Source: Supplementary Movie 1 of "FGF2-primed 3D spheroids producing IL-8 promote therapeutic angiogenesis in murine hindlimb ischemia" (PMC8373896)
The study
The authors coat polystyrene plates with MBP-FGF2, the growth factor FGF2 fused to maltose-binding protein, which sticks to the plastic. They grow human adipose-derived stem cells (hASCs) on this surface, study how it affects the cells' adhesion and signalling, and test the cells as a possible treatment for poor blood supply in a mouse limb.

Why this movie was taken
It is part of the basic description of the culture method. It shows hASCs in one well of a 384-well microplate coated with MBP-FGF2. The methods give 10,000 passage-5 cells per well, in serum-free medium at 37 °C with 5% CO2. It is a single greyscale view, with no fluorescent marker described and no separate control panel. The clock at the bottom, read as hours:minutes:seconds, runs from 00:00:00 to 24:00:00. No scale bar is visible in the first and last frames; the frame interval and the microscope used for the movie are not stated.

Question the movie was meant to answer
How do the cells behave and arrange themselves on this coated surface during the first day after seeding?

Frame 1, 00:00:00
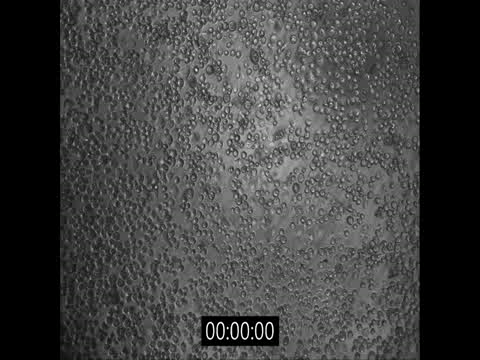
Human adipose-derived stem cells have just settled as a dense suspension onto plastic coated with MBP-FGF2, and they have not yet visibly spread. Nearly every cell is a small, rounded body, and the close-up shows no flattened margins or long protrusions. That is the shape expected of detached cells, whose cortical actomyosin holds them round until adhesions anchor them.

These mesenchymal cells normally flatten into spindles by binding matrix through integrins. Serum-free medium supplies little of the fibronectin and vitronectin that would usually coat the plastic, so early attachment probably depends on the immobilised FGF2 and on matrix the cells secrete. In other work, FGF2 binds cell-surface heparan sulphate proteoglycans as well as FGF receptors, so the coating could act as both a foothold and a signal. Cadherins can also join neighbouring cells, and actomyosin can pull on those contacts.

The movie therefore probes the balance between cell–surface adhesion and cell–cell cohesion over a day. At the start, cells cover the well fairly thoroughly, as singles and loose touching groups with small bare gaps. Their contacts may simply reflect crowding at 10,000 cells per well; a still frame cannot show whether they are bonded or firmly attached. A few larger, darker bodies could be clumps or big cells.

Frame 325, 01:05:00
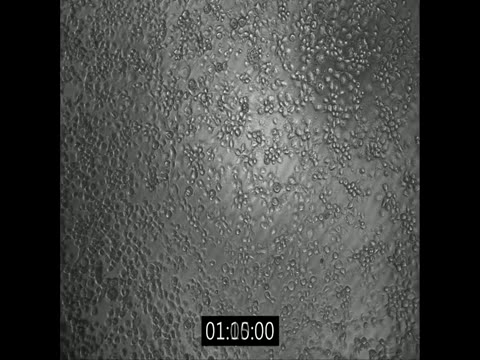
Within the first hour, the stem cells begin to adhere and gather, and many lose the fully rounded shape of suspended cells. In the middle of the well, the even scatter breaks up into chains and compact rosettes of several cells, with wider bare plastic between them. Change is slight over the first 20 minutes; clusters then become clear by about 35–45 minutes and tighten afterwards. Many cells are now oval or pointed, so actin-driven protrusion has probably begun, but few have flattened into long spindles.

This is too fast for division, so the clusters must come from existing cells moving together. Cells probably touch neighbours with short protrusions, form early cadherin contacts and pull with actomyosin, while anchorage to the FGF2 coating stays weak enough to let them shift. Drift of loosely held cells could help bring them together, but would not explain the pointed shapes. Tightening makes crowding alone a less likely explanation for the contacts. Toward the denser side, cells remain more evenly packed, so aggregation is not uniform.

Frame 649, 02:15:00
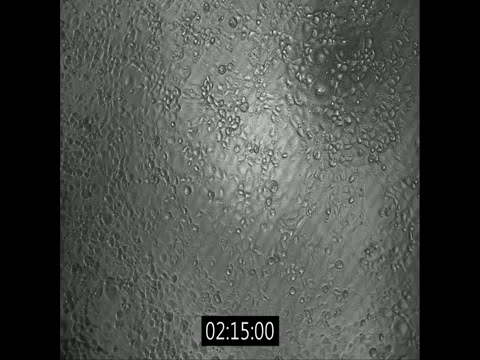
Spreading on the coated surface is now overtaking the early clustering: many stem cells flatten and elongate, and several of the clusters come apart. The rosettes in the middle of the well stay compact until about 01:30–01:40, then loosen, and by 02:15 one has become a loose scatter while its recognisable neighbours keep their places. Cells that stood out as thick, refractile bodies fade into faint, low outlines, and some stretch into spindles, as expected when a cell thins against the plastic. Some loss by detachment or focus drift is possible, but sharp round cells remain beside the faint ones, so defocus alone is unlikely.

Probably Rac-driven actin protrusions are extending while FGF receptors and heparan-sulphate proteoglycans hold the coating, strongly enough to draw cells off their neighbours. In related mesenchymal stem cells on MBP-FGF2, adhesion is described as mainly FGFR1–heparan sulphate dependent, integrin-independent and rather weak (PMC13223357); integrins gripping secreted matrix could still help here. The early clusters therefore look largely reversible. Spreading is uneven: a chain left of centre and the crowded upper-right patch keep rounded, touching cells.

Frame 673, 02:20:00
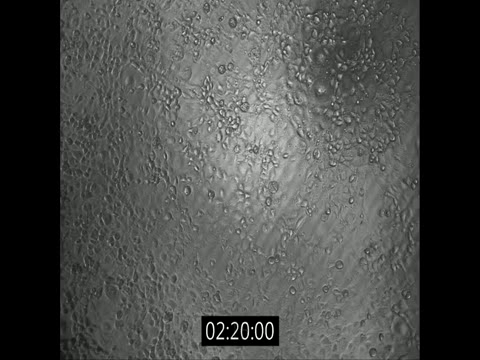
The stem cells hold nearly the same arrangement over these five minutes, so the switch from clustering to spreading continues too slowly to show as a clear step here. The loosened group in the lower middle of the well keeps its spacing, neither re-forming a rosette nor dispersing further. A nearby spindle keeps its length, and a rounded cell beside the group keeps its single short process. Small changes in outline among other cells are too slight to call a trend.

This stability fits cells that are at least partly anchored, with adhesions probably turning over and strengthening beneath them while their bodies stay put. It is not proof of firm attachment, because loosely settled cells in still medium could also remain in place for five minutes. The crowded upper-right patch and the chain left of centre are still rounded and touching, so local differences in spreading persist.

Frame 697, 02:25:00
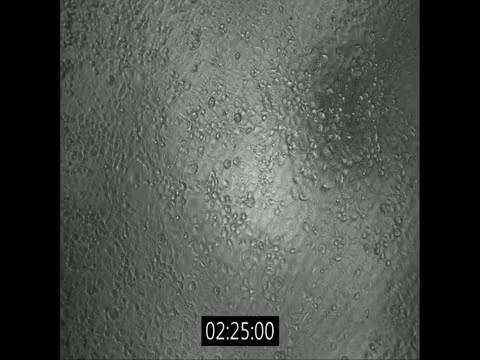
The stem cells keep their neighbourhoods almost unchanged over these five minutes, even though the view has shifted across the well. The chain of touching cells, the adjacent pair of round cells, the star-like group and the large granular cell all moved together, by about twelve cell diameters and with their spacing preserved. Such a uniform displacement is far too fast and coordinated for mesenchymal crawling, so it is not migration or new clustering. The lighting pattern moves the same way, so the plate itself probably moved under the lens. The cells now at the top are newly visible, and the loosened group in the lower middle has left the view.

Keeping their positions relative to one another through that movement modestly supports anchorage, probably through FGF receptors and heparan-sulphate proteoglycans that bind the coating, with integrins on secreted matrix as a possible addition. Outlines that fade during the change are as crisp as before once the view settles, so there is no sign of sudden further flattening.

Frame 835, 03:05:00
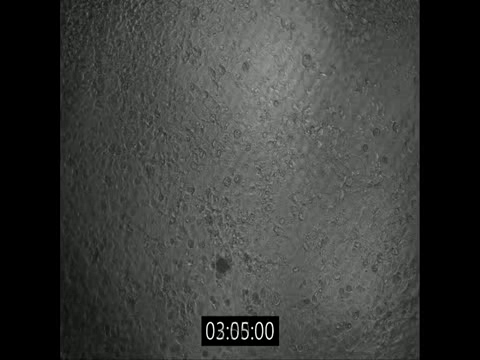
The stem cells are holding their places on the FGF2 coating while the crowded upper-right patch slowly spreads. After one more shared shift, this field stays in register from 02:30 to 02:50, and some of the patch's rounded cells become pointed or drawn out, with thin processes linking a chain along its lower edge. Actin-driven protrusion is probably extending between neighbours as adhesions strengthen, so spreading and cell–cell contact seem to coexist here rather than simply compete.

By 03:05 the view has moved about thirty cell diameters toward the lower part of the well, so most of the cells seen at 02:50 are out of sight. Within the narrow strip common to both views, individual round cells keep their positions relative to one another across these 15 minutes, so wholesale detachment is unlikely. Much of the left and lower area now in view is covered by closely apposed cells, many with polygonal outlines, which suggests that flattened cells have joined into a nearly continuous layer. Focus and lighting also differ, so the change in outlines cannot be read as sudden flattening. A dark clump lies among them; that part of the well was not seen before, so its origin cannot be told.

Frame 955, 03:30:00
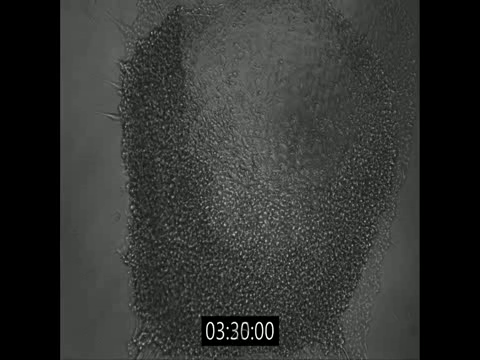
The stem cells now act as one contracting sheet, which pulls its edge off the coated plastic and folds or piles it over its own centre. By 03:10 packed cells line both sides, and by 03:15 the left margin has swept into view, leaving nearly bare surface behind it. The rim's sharp inner border advances by about five cell diameters in the next five minutes, whereas most cells just ahead of it move by less than one; a clump standing in its path at 03:15 is lost beneath the rim by 03:20. The rim therefore seems to ride over the centre rather than push it along. Through 03:30 both sides and the upper margin draw inward, and packed, refractile cells close over the centre, fastest from below after 03:20.

Actomyosin tension, passed between cells probably through cadherins and shared matrix, now seems to exceed adhesion at the rim. In related mesenchymal stem cells on MBP-FGF2, the edges of the monolayer also curl inward before the sheet condenses (PMC13223357). Individual crawling or division would be far too slow. Thin spikes trailing from the margin are probably stretched cells or retraction fibres still anchored outside. Passive peeling could have started it, but continued inward shortening favours contraction. The earlier spreading probably helped build the layer that now carries this tension.

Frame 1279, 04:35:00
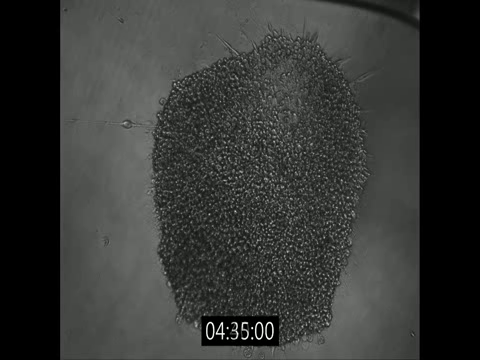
The stem-cell sheet keeps contracting into one compact mass, now surrounded by bare plastic, but its shortening slows. The margin pulls in most quickly before about 04:00, losing roughly a tenth of its footprint between 03:45 and 04:00, then takes the next 35 minutes to lose about as much again. The thinner central area shrinks to a small window near the upper end, as rounded, refractile cells pack into it. This supports crowding or thickening of existing cells, although the view cannot measure height.

Actomyosin probably still pulls through cell–cell contacts, while slowing could reflect resistance from packed cells, falling tension or remaining anchorage. Some anchors fail along the way: strands holding the lower corners shorten or disappear by about 04:15, and those corners become blunter. Other spikes persist around the upper margin. On the left, the mass retreats from a tethered cell, whose spindle-shaped body becomes a round bead on a long thread, probably as its adhesions or cortical tension change. Such lingering tethers suggest that a few cells grip the coating more strongly than the sheet does, but cohesion dominates overall.

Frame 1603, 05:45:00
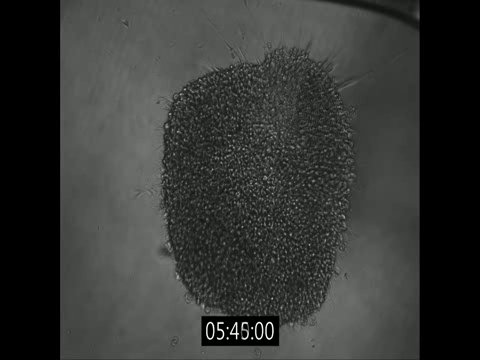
The stem-cell mass keeps contracting and is becoming rounder, losing roughly a sixth of its footprint at a steady creep. Its lower left corner smooths into a curve, most clearly around 05:20–05:30. Loss of local anchors, together with cortical actomyosin and cell–cell adhesion acting like surface tension, probably drives this, as in other cell aggregates. The paler window near the upper end narrows further as cells pack in, so thickening remains likely, though height is unseen.

The beaded cell on the left had only a brief hold: its thread vanishes by 04:45, and a round cell then sits on the margin at that level, probably the same cell pulled back after its anchor failed. Spikes around the upper margin persist, some now drawn into long, thin threads, and the upper end keeps a lobed outline, so remaining anchorage probably resists rounding there. A few rounded cells lie outside the lower margin, so not every cell stays bound to the mass.

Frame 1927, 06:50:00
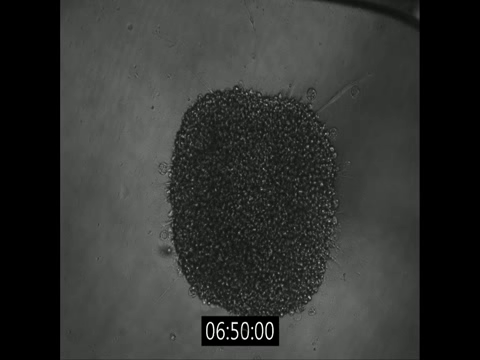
The stem-cell mass sheds most of its remaining upper anchors and contracts by roughly another quarter in footprint. Its fastest step comes by 05:55, when the protruding upper lobe pulls in and leaves a low shoulder. Shortening then slows to a creep, mainly at the upper end and sides, while the lower end moves little. This sudden retreat fits stored actomyosin tension being released as local adhesions fail, so the anchorage that I thought was resisting rounding there has largely given way.

The paler window fades into the packed mass by about 06:40, and the whole body looks darker, which supports thickening into a multilayered aggregate. One spindle at the upper right still bridges from the mass to the plastic, but its grip is slipping: its faint outer tip creeps inward by a few cell diameters while the thicker part next to the mass lengthens. The mass is probably stretching it as its outermost adhesions give way.

Several large, round cells with bubbly outlines now sit along the margin. They may be detached, blebbing or dying cells that the aggregate has not retained; their fate is unclear.

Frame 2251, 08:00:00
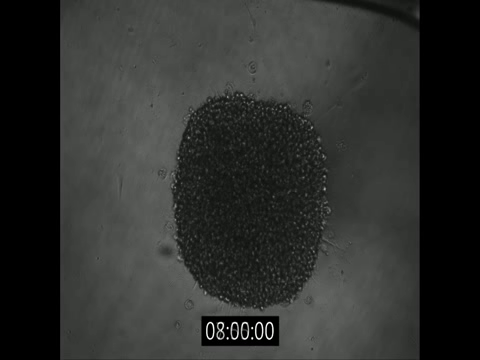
The stem-cell mass continues to compact, but more slowly: its footprint falls by roughly 15% over these 70 minutes, without the abrupt retreat seen earlier. Both ends and sides draw in, the right side more than the left, leaving a smooth oval that is still clearly longer than wide. Sustained actomyosin tension across cell–cell contacts probably drives this against growing resistance from packed cells. The centre darkens and loses its bright cell outlines while the rim keeps them, consistent with a thicker, domed body that blocks more light, although focus may contribute.

Anchors keep failing. The spindle at the upper right fades and by 08:00 no longer visibly bridges to the mass, so its link has probably broken or thinned beyond detection. Short fibres remain at the lower right and lower margin.

Several bubbly round cells now lie clear of the retreating edge, supporting my suggestion that the aggregate does not retain them. A slim spindle persists on the bare plastic to the left, so the coating can still hold an isolated cell.

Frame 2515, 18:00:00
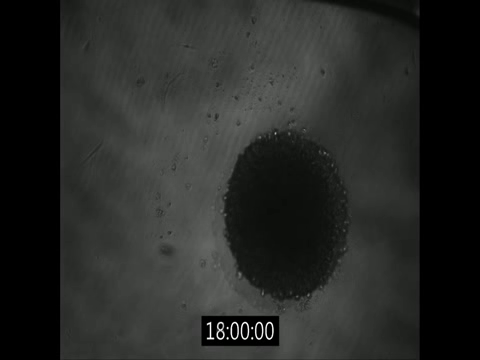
The stem-cell aggregate finishes most of its compaction, losing roughly 35% of its footprint, then slides across the coating as one body. Shrinkage slows steadily, with most of it done by 14:00, as expected when actomyosin tension meets resistance from tightly packed cells. The centre goes nearly opaque and the outline becomes a smooth egg shape, supporting a thick, multilayered spheroid.

Between 14:00 and 18:00 the mass moves down and to the right by about a third of its width. The well edge and a fixed dark spot stay put, so this is not a field shift. Its last broad anchorage has probably failed. A tether at the upper left, visible at 11:00 and longer by 14:00, no longer joins the mass, which moved away from it; contraction toward remaining contacts, or fluid drift, could explain the slide.

Rounded cells and debris stay behind along the old margin, so the aggregate does not retain every cell. The isolated left-hand spindle, probably the same cell, has shifted and turned, suggesting that single cells can crawl on this coating.

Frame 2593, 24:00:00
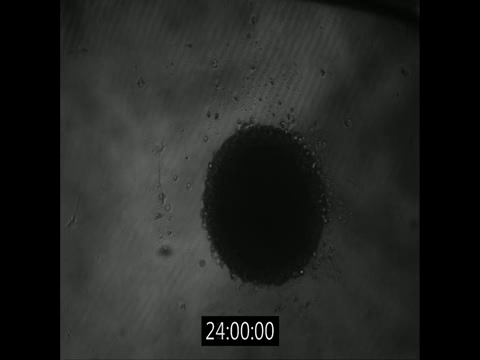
The stem-cell aggregate has almost finished compacting, losing only about 5–10% more footprint in six hours and remaining an oval, opaque spheroid. Actomyosin tension is probably now nearly balanced by resistance from packed cells.

The whole body creeps back leftward and slightly upward, by about a fifth of its width and at a fairly even pace, while the fixed dark spot stays put. This reversal weakens my suggestion of contraction toward remaining contacts, unless those contacts shifted; loose attachment with fluid drift or uneven rim traction fits as well. Rounded cells and debris trail along the retreating right margin, so retention stays incomplete.

Cells outside the aggregate behave differently. The left-hand spindle, probably the same cell, moves well down the plastic and acquires a broader end. A long, thin process also appears among cells along the old left margin after 20:00. Individual cells can therefore still adhere and probably crawl, but at this density cohesion wins for most of the population. Viability inside the dark core cannot be judged.

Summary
Adipose-derived stem cells balance grip on the FGF2-coated plastic against cohesion with one another, and here cohesion wins. At 00:00 they are a dense layer of rounded cells. By about 01:05 many are oval or pointed and small rosettes have gathered; after about 01:40 several rosettes loosen as cells flatten, and by 02:20 some are spindles with thin processes. They probably spread by actin protrusion while FGF receptors and heparan-sulphate proteoglycans hold the coating. By 03:05 much of the visible well carries closely apposed cells in a nearly continuous layer.

From 03:10–03:15 this sheet retracts from the plastic. Its thick rim rides over a nearly stationary centre, as if the edge folds or piles inward. Actomyosin tension, carried across cadherin contacts and shared matrix, probably drives this. Tethers then fail in steps, notably by 05:55, and the mass rounds up as under surface tension. Its footprint falls by more than half between 06:50 and 24:00, mostly before 14:00, as it becomes an opaque, probably multilayered oval spheroid. The spheroid then slides and partly returns, while a few cells stay on the plastic.

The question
On this surface, the cells attach and spread only briefly as a layer, then pull themselves into one compact, three-dimensional aggregate within the first day. The movie answers clearly for overall arrangement: compare 02:20 (partly spread layer), 03:15–03:30 (retracting sheet with an advancing rim), 06:50 (isolated mass) and 24:00 (dark spheroid).

It answers only partly for how and why. Movements of the view and changes of focus between 02:20 and 03:10 obscure the onset, and height is inferred from opacity. With one well, no control surface and no markers, the movie cannot show that MBP-FGF2 causes the aggregation, which molecules act, or whether the core survives. In other work, related mesenchymal stem cells on MBP-FGF2 also spread, curl inward at the edges and condense, whereas without the coating they form only loose, irregular aggregates (PMC13223357).

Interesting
1. The layer retracts collectively and abruptly after about three hours, and its rim passes over cells that barely move. Tension may have to build until it exceeds weak anchorage at the rim, which then curls. I am confident of the retraction and the advancing rim, moderately of the folding and the mechanism. Side views would test folding; inhibiting myosin or ROCK, blocking N-cadherin, competing with heparin and varying coating density should each shift the timing if this is right. Related cells took about 12 hours to curl (PMC13223357), so density, cell source or medium may set the clock.

2. A few cells stay on the plastic, and a left-hand spindle appears to move between 08:00 and 24:00. Isolated cells may grip well enough to crawl, so cell density could decide between spreading and aggregation; alternatively, these cells form an adhesive subset. Confidence is moderate, since identity across gaps is uncertain. Seeding dilutions and tracking labelled cells would distinguish these.

3. The compact spheroid slides right and down, then back, leaving rounded and bubbly cells behind. It may be only loosely attached, and it may exclude damaged cells. The movement is clear; its cause and the cells' fate are not. Adhesion imaging, flow-tracing beads, and annexin V with a viability dye would test this.

